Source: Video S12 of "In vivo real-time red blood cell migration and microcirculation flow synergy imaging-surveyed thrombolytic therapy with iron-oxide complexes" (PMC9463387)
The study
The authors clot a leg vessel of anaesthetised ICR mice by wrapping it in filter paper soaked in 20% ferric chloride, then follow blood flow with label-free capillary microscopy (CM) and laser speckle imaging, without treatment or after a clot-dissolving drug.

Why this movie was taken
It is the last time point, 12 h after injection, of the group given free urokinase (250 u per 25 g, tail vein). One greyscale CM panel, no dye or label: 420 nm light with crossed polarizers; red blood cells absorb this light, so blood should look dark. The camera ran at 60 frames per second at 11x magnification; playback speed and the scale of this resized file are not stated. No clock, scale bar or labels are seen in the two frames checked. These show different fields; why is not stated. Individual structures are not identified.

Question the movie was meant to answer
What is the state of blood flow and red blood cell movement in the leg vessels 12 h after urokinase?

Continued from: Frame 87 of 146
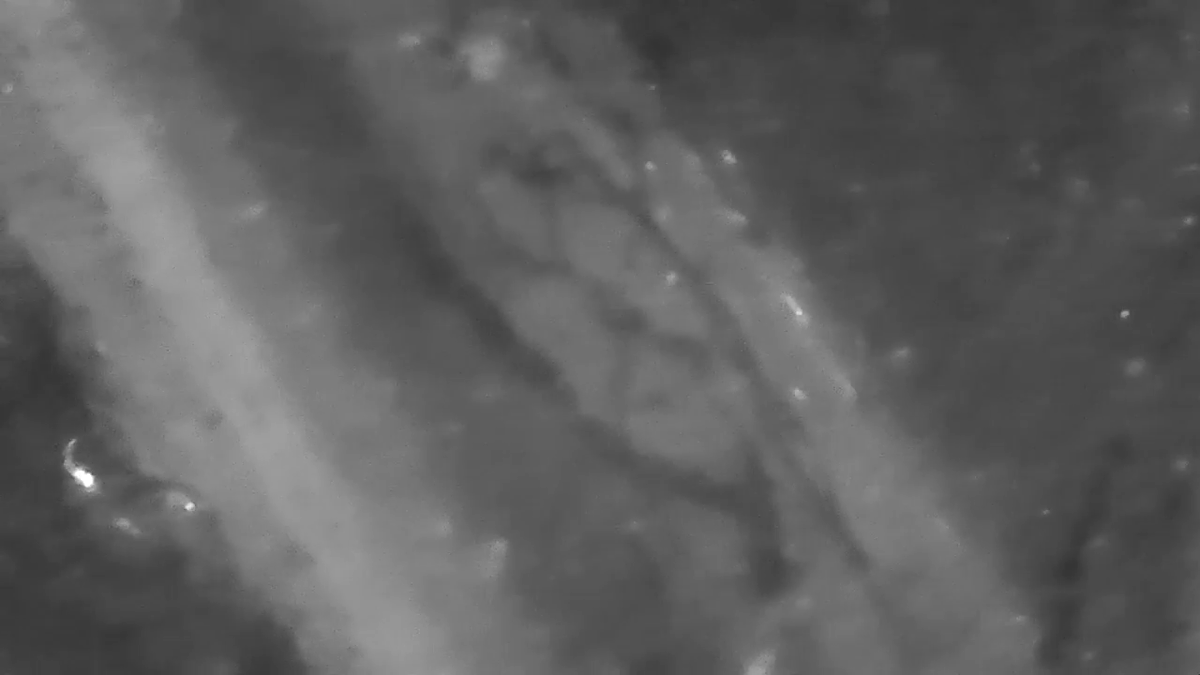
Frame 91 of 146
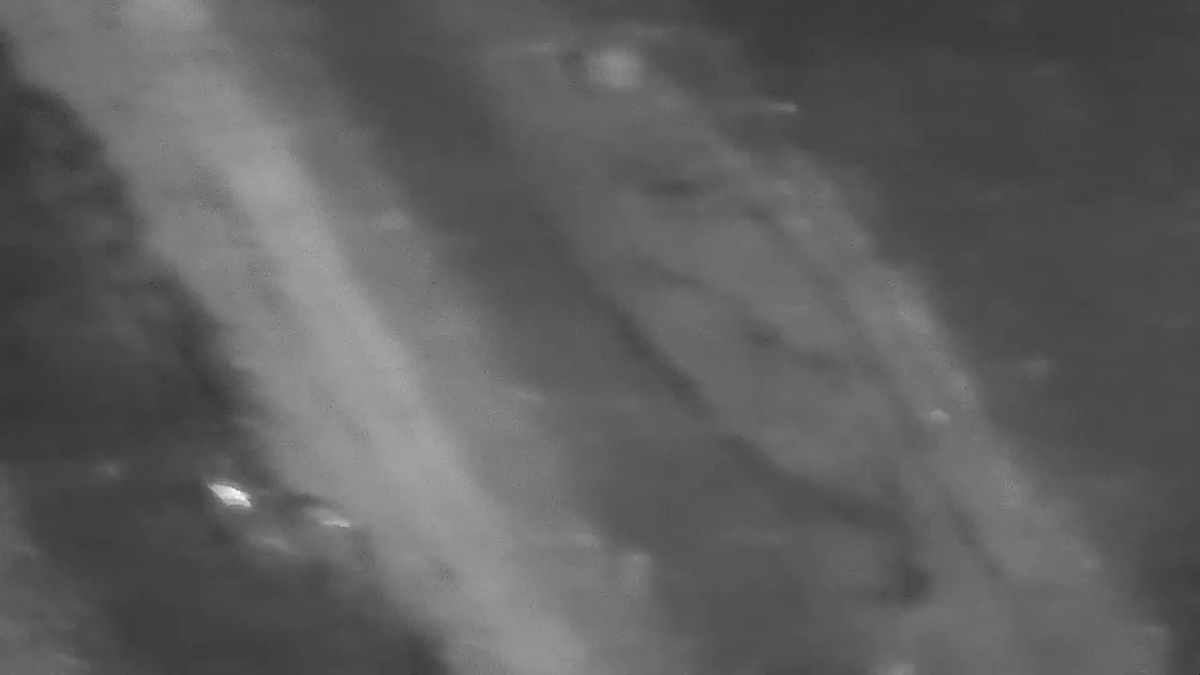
Red cells keep the same distribution through the superficial network during another short calm. The wide vessel, capillary cross-links, trunk and dark mesh spot repeat their pattern in two successive sharp views, with no cell train or plasma gap passing along them. Two views add little to the slight case for stalled blood and do not exclude dense, fast flow. The strip of tissue from the wide vessel to the far edge of the pale band is now about a tenth narrower than before, although its vessels stay filled, so the tissue is probably being tilted or squeezed slightly as the leg is moved.

The whole leg view then shifts sideways quickly. Cross-links lying along the motion survive while those crossing it disappear, again showing motion blur rather than capillary closure. The deep vessel is carried out of view, so its loss is not emptying.

On the other side of the network, a broad pale cord shows faint lengthwise streaks and small dark specks during the calm. The streaks suggest bundled fibres, probably tendon, fascia or nerve; the specks could be short capillary segments, leaked red cells or pigment. Urokinase's lasting effect remains undecided.

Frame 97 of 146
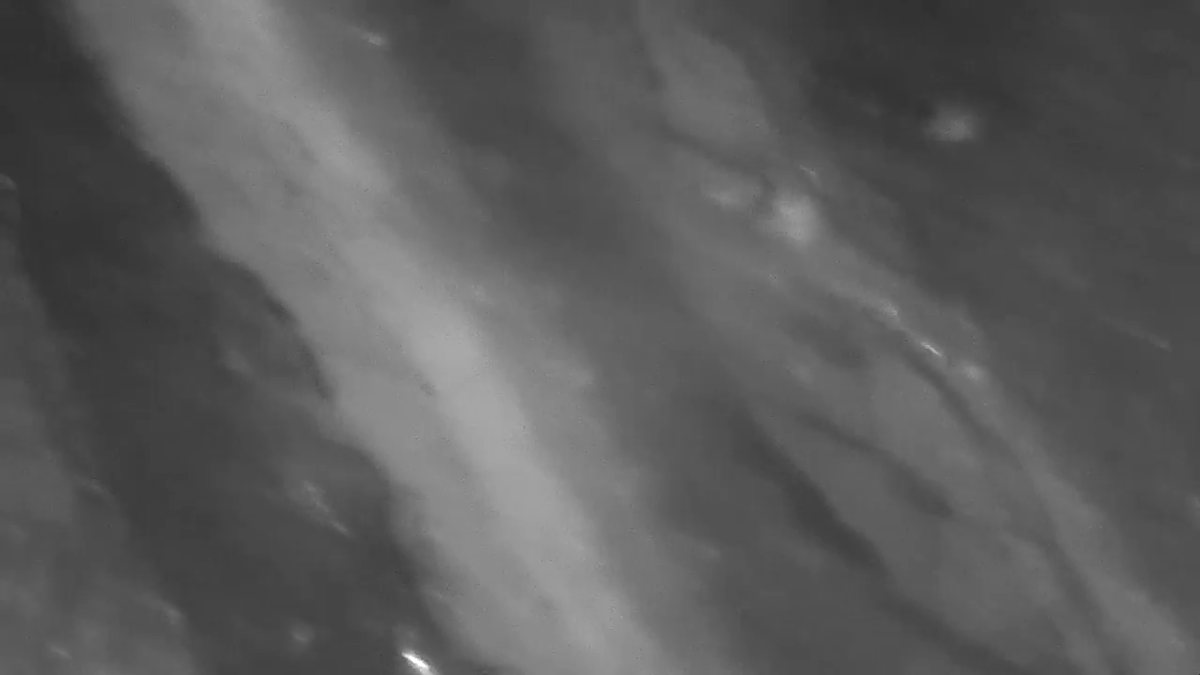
Red cells still fill the superficial network, but the tissue carrying it changes shape in view. In the brief, nearly still spell after the sideways shift, the wide vessel, capillary meshes and dark spot return, yet the strip from the wide vessel to the far edge of the pale band is about a fifth narrower than it was before the last two shifts, and the meshes are crowded together. The wide vessel keeps its distance from the bright spots while the pale band's edge draws in. The strip is probably rolling edge-on or being compressed as the leg is moved; active contraction seems less likely, since the jolts arrive with shifts of the whole view. No plasma gap or cell train passes in so short a calm.

The whole leg view then shifts obliquely, roughly along the long vessels. These now persist as dark streaks while the capillaries linking them fade, the result expected of motion blur when its direction changes, not of capillary closure.

The shift brings the network's far end back into view, with the bright spots and the branched narrow vessel seen earlier beyond the tangle. It is the same blood-filled tissue rather than a new field. The broad cord moves along without visible shortening. Reperfusion after urokinase remains unproven.

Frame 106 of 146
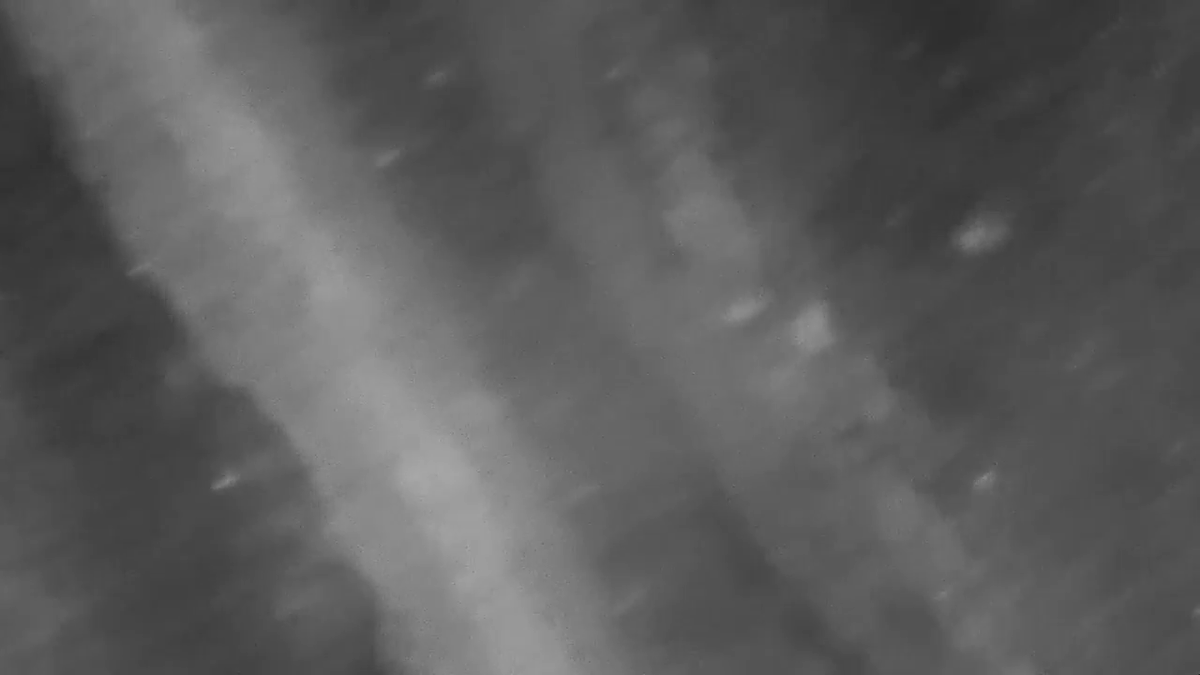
Red cells still fill the network's far end, which now occupies the view. In a nearly still spell, the narrow vessel and its side branch sharpen, the small capillary tangle opens into winding loops beside the bright spots, and the wide vessel runs along the edge of the tissue as a dark, tapering stretch. Through four sharp views, including a small shift of the whole leg view, loops, branch and taper keep their pattern, with no plasma gap or cell train passing. That adds a little to the hint of stalled blood, but dense, fast flow remains possible. The strip stays narrowed and its pale band is reduced to a thin margin, which fits tissue still turned partly edge-on.

The leg view then shifts quickly across the long vessels. The narrow ones vanish and the wide vessel blurs to a smudge, the reverse of their survival when the motion ran along them, so this is blur, not drainage or constriction. The specks and faint streaks on the broad cord, visible during the calm, fade at the same time. Reperfusion after urokinase remains unproven.

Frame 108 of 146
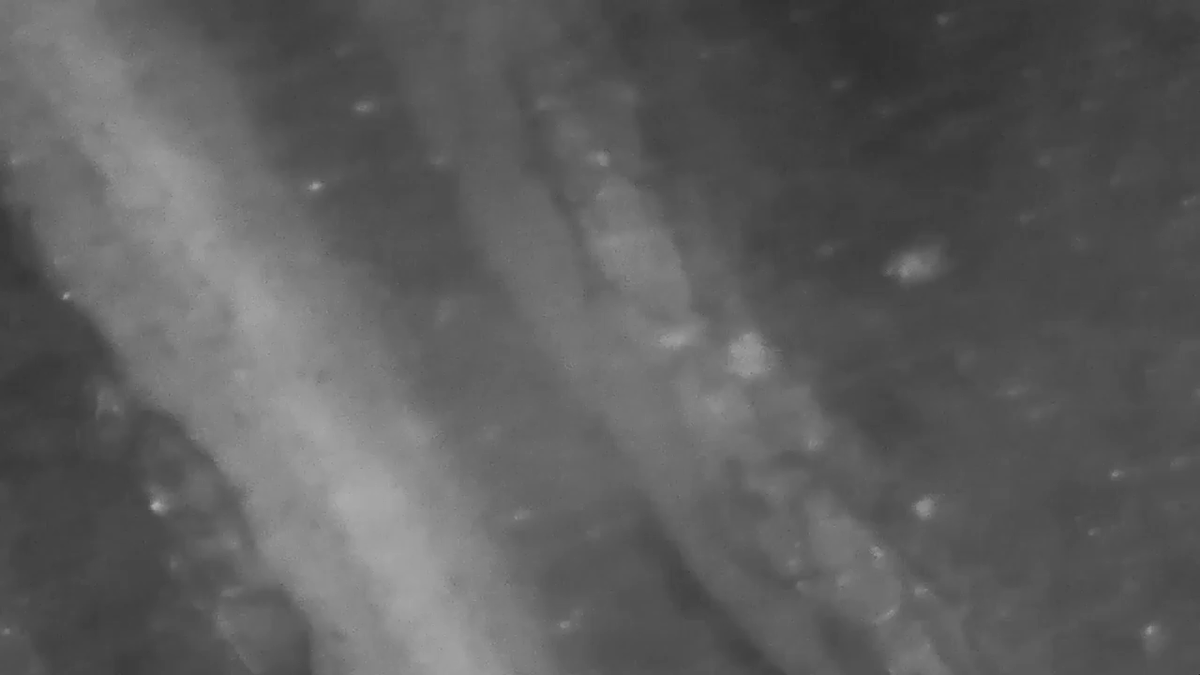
Red cells had not drained from the wide vessel: as the leg view slows over these two frames, its smudge sharpens again into a tapered dark wedge along the edge of the network tissue. The branched narrow vessel farther along also returns as a dark line. All the tissues move together, and the recovery follows the slowing motion, so it reflects the end of blur rather than refilling.

Beside that vessel, the pale islands of tissue between the vessels regain their thin dark outlines. The islands could be small fat lobules, which elsewhere carry capillaries around their margins, so some outlines may be lobule borders as well as blood-filled vessels. Rounded shapes on the far side of the broad cord also regain edges and may be fat cells or lobules.

The cord keeps its width, without visible shortening. No red cell train or plasma gap can be followed in so short an interval, so flow after urokinase remains undecided.

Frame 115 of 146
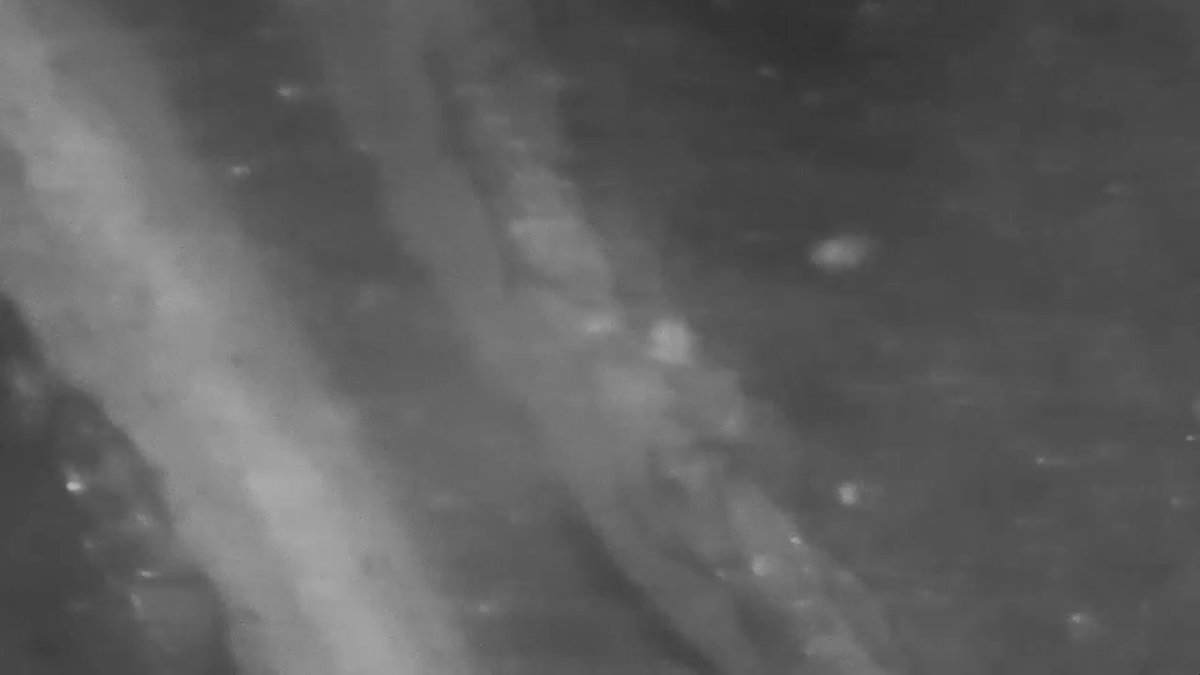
Red cells show no resolvable passage at the network's far end. Over several nearly still, sharp views, the branched narrow vessel, the loops of the capillary tangle and the tapered wide vessel keep their shape and darkness, and no plasma gap or cell train passes along them. With so few frames, this barely adds to the weak hint of stalled blood.

The calm strengthens the fat-lobule reading for the rounded bodies on the far side of the broad cord, which gain closed outlines. The pale islands beside the narrow vessel may be lobules too, with capillaries along their borders. The wide vessel stays soft-edged on the side facing the cord while its neighbours sharpen, so part of it probably lies deeper or under tissue; it keeps its place relative to the bright spots and tangle, so this is not a new structure.

The cord shows scattered dark specks, with no clear vessel crossing it. All the tissues then shift sideways together, and fine borders blur, which is not capillary emptying. Urokinase's lasting effect remains undecided.

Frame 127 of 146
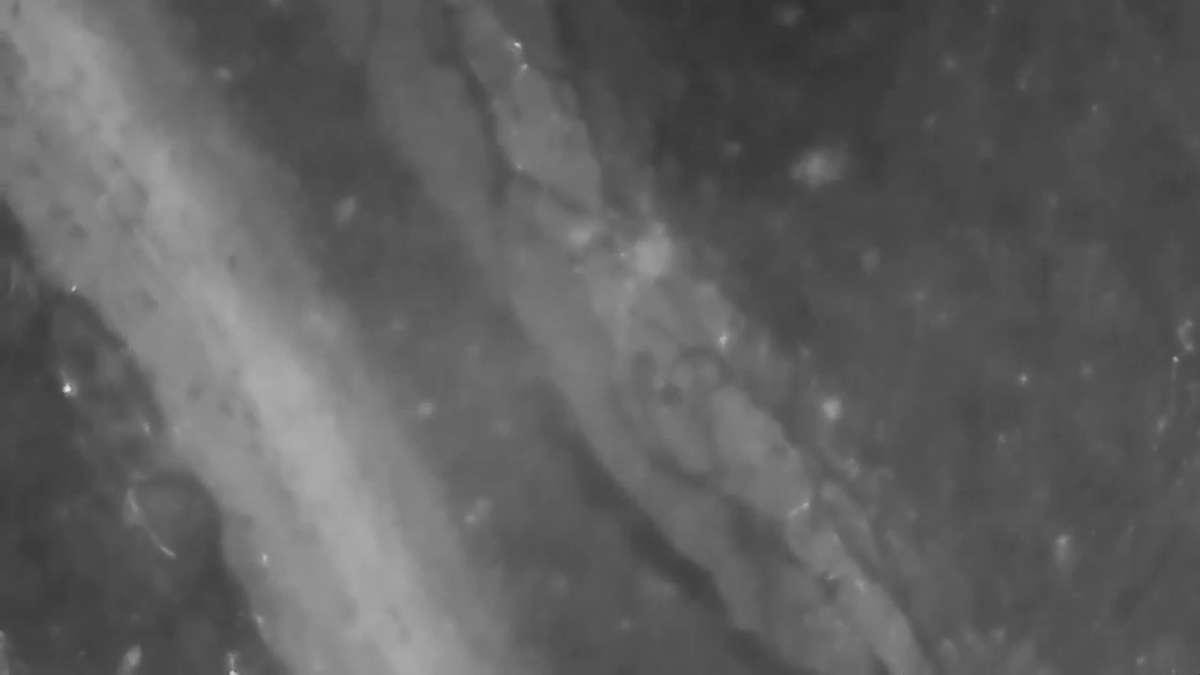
Red cells still show no resolvable passage here. In the final, nearly still views, the narrow vessel keeps its course and side branch, and the capillary tangle, now seen as a curl with dark dots, stays fixed, with no plasma gap or cell train passing. The dots are probably turns of the looping capillaries seen end-on. These few views add little to the weak hint of stalled blood.

The dark specks on the broad cord sharpen again; they travel with the tissue and stay put when it is calm. Circulating cells would be expected to move along the cord, so trapped or leaked red cells, short capillary segments or surface pigment fit better.

The whole leg view shifts lengthwise before settling, revealing more of the wide vessel. It follows the crisp edge of the network tissue but fades gradually on its other side, which fits a vessel partly covered by tissue. The network strip remains about a quarter narrower than in the early calm views, yet its vessels stay dark, so tilting or compression has not visibly emptied them. Reperfusion after urokinase remains unproven.

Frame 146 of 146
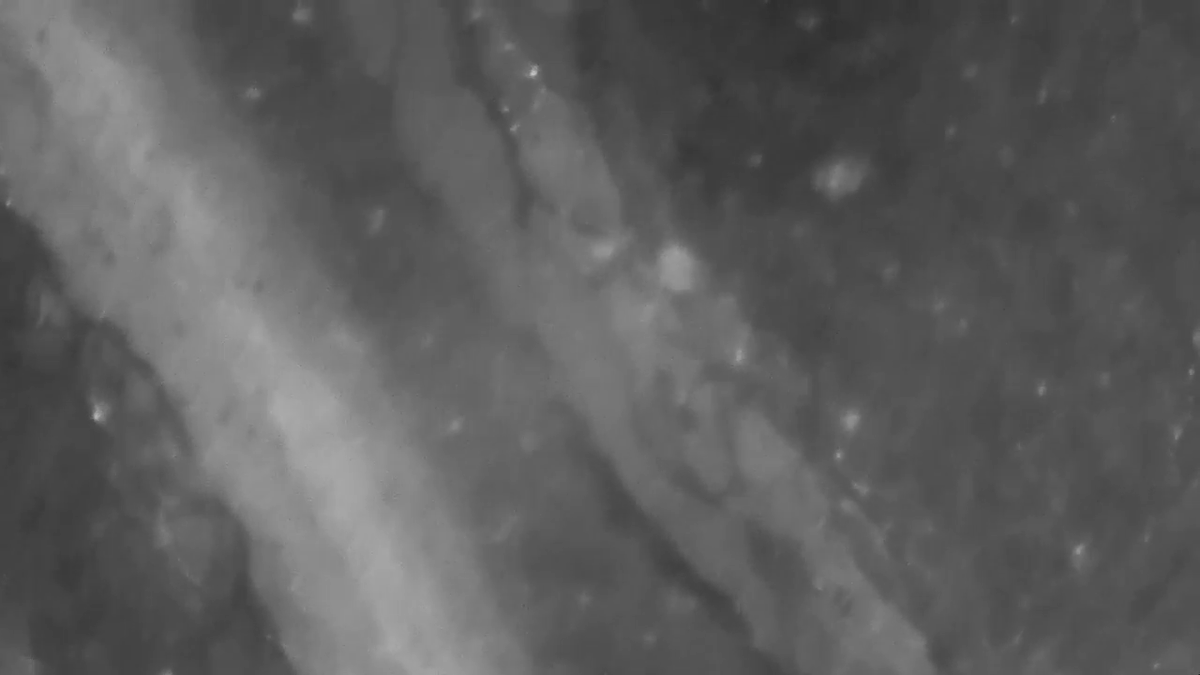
Red cells show no resolvable passage before the movie ends. Through two nearly still spells, separated by a small step of the whole leg view, the narrow vessel keeps its side branch, the capillary tangle keeps its dots and the wide vessel keeps its outline, with no plasma gap or cell train passing. The broad cord's specks also hold their arrangement, again unlike circulating cells.

In the last frames, the view shifts slightly and the tangle, side branch and specks all soften together. Blur or a slight loss of focus explains this better than capillary emptying or vasoconstriction.

Overall, 12 h after urokinase, the superficial network was well filled with red cells, without visible movement. In the study's untreated 12 h recording, dark columns and plasma gaps do creep along one thin vessel from frame to frame, so slow, gapped flow of that kind should have been noticeable here. Lasting stasis or renewed clotting after a short-lived drug would fit, but dense flow too fast or uniform to resolve remains possible. No clot was identified with confidence, so reperfusion is neither shown nor excluded; laser speckle, which senses motion directly, could help decide.

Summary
Red cells normally stream from arterioles through capillaries to venules, and their haemoglobin makes filled vessels dark at 420 nm. In this model, ferric chloride injures the vessel lining and promotes clotting; urokinase generates plasmin, which cuts fibrin. The movie samples the outcome at 12 h. It has no clock; if no captured frames were dropped, it lasts about 2.4 s.

Red cells filled one superficial network throughout: a wide vessel, a trunk, capillary cross-links, a small capillary tangle and long narrow vessels. In nearly still spells (frames 24–28, 58–63, 71–73, 77–79, 100–104, 123–133 and 138–144), no cell train or plasma gap visibly moved. A deeper vessel kept a faint interval in its dark column until it left view around frame 90. From then on the view moved toward the network's far end and a broad, probably fibrous cord. Between frames 84 and 94 the strip of tissue carrying the network became about a fifth narrower, and it stayed about a quarter narrower near the end, probably because it tilted or was compressed as the leg was moved; its vessels stayed filled. Repeated fading of capillaries followed shifts of the whole leg view, so it does not indicate drainage or constriction.

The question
The movie answers it only partly. Superficial vessels contained red cells 12 h after urokinase, and the repeated pattern in the calm spells shows no resolvable red cell movement. In the study's untreated 12 h recording (Supplementary Video 6), columns of red cells and plasma gaps do creep along one thin vessel, so the method can show slow, gapped flow, and none was found here. This slightly favours stalled blood, as expected if the clot persisted or re-formed, but fast, dense, uniform flow would look similar, and each still spell lasts only a few frames. No clot was identified: the deep vessel's faint interval and the trunk's fade could reflect depth or overlying tissue. Because fields and vessels differ between recordings, and one untreated vessel still moved, the movie cannot establish urokinase's effect.

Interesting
1. Closed capillary loops link the wide and narrow vessels (clearest in frames 7–94). They could carry blood around a block, or simply hold stagnant cells. I am fairly sure of the connections, unsure of flow. Tracking sparse labelled red cells or an injected plasma dye would show which loops are perfused.

2. The wide vessel keeps a notch and slight beading (clearest at frames 27 and 79). This could be uneven calibre, residual wall thrombus or packed red cells. The fixed pattern is fairly secure, its cause is not. Labelled fibrin and platelets, with depth-resolved imaging of the wall, could separate these.

3. Dark specks keep their arrangement on the broad cord (frames 88–146). They could be leaked or trapped red cells, short capillary segments or pigment. I am confident that they travel with the tissue, but not of their identity. Histology with endothelial and red cell markers, compared with an uninjured leg, would test for leakage.

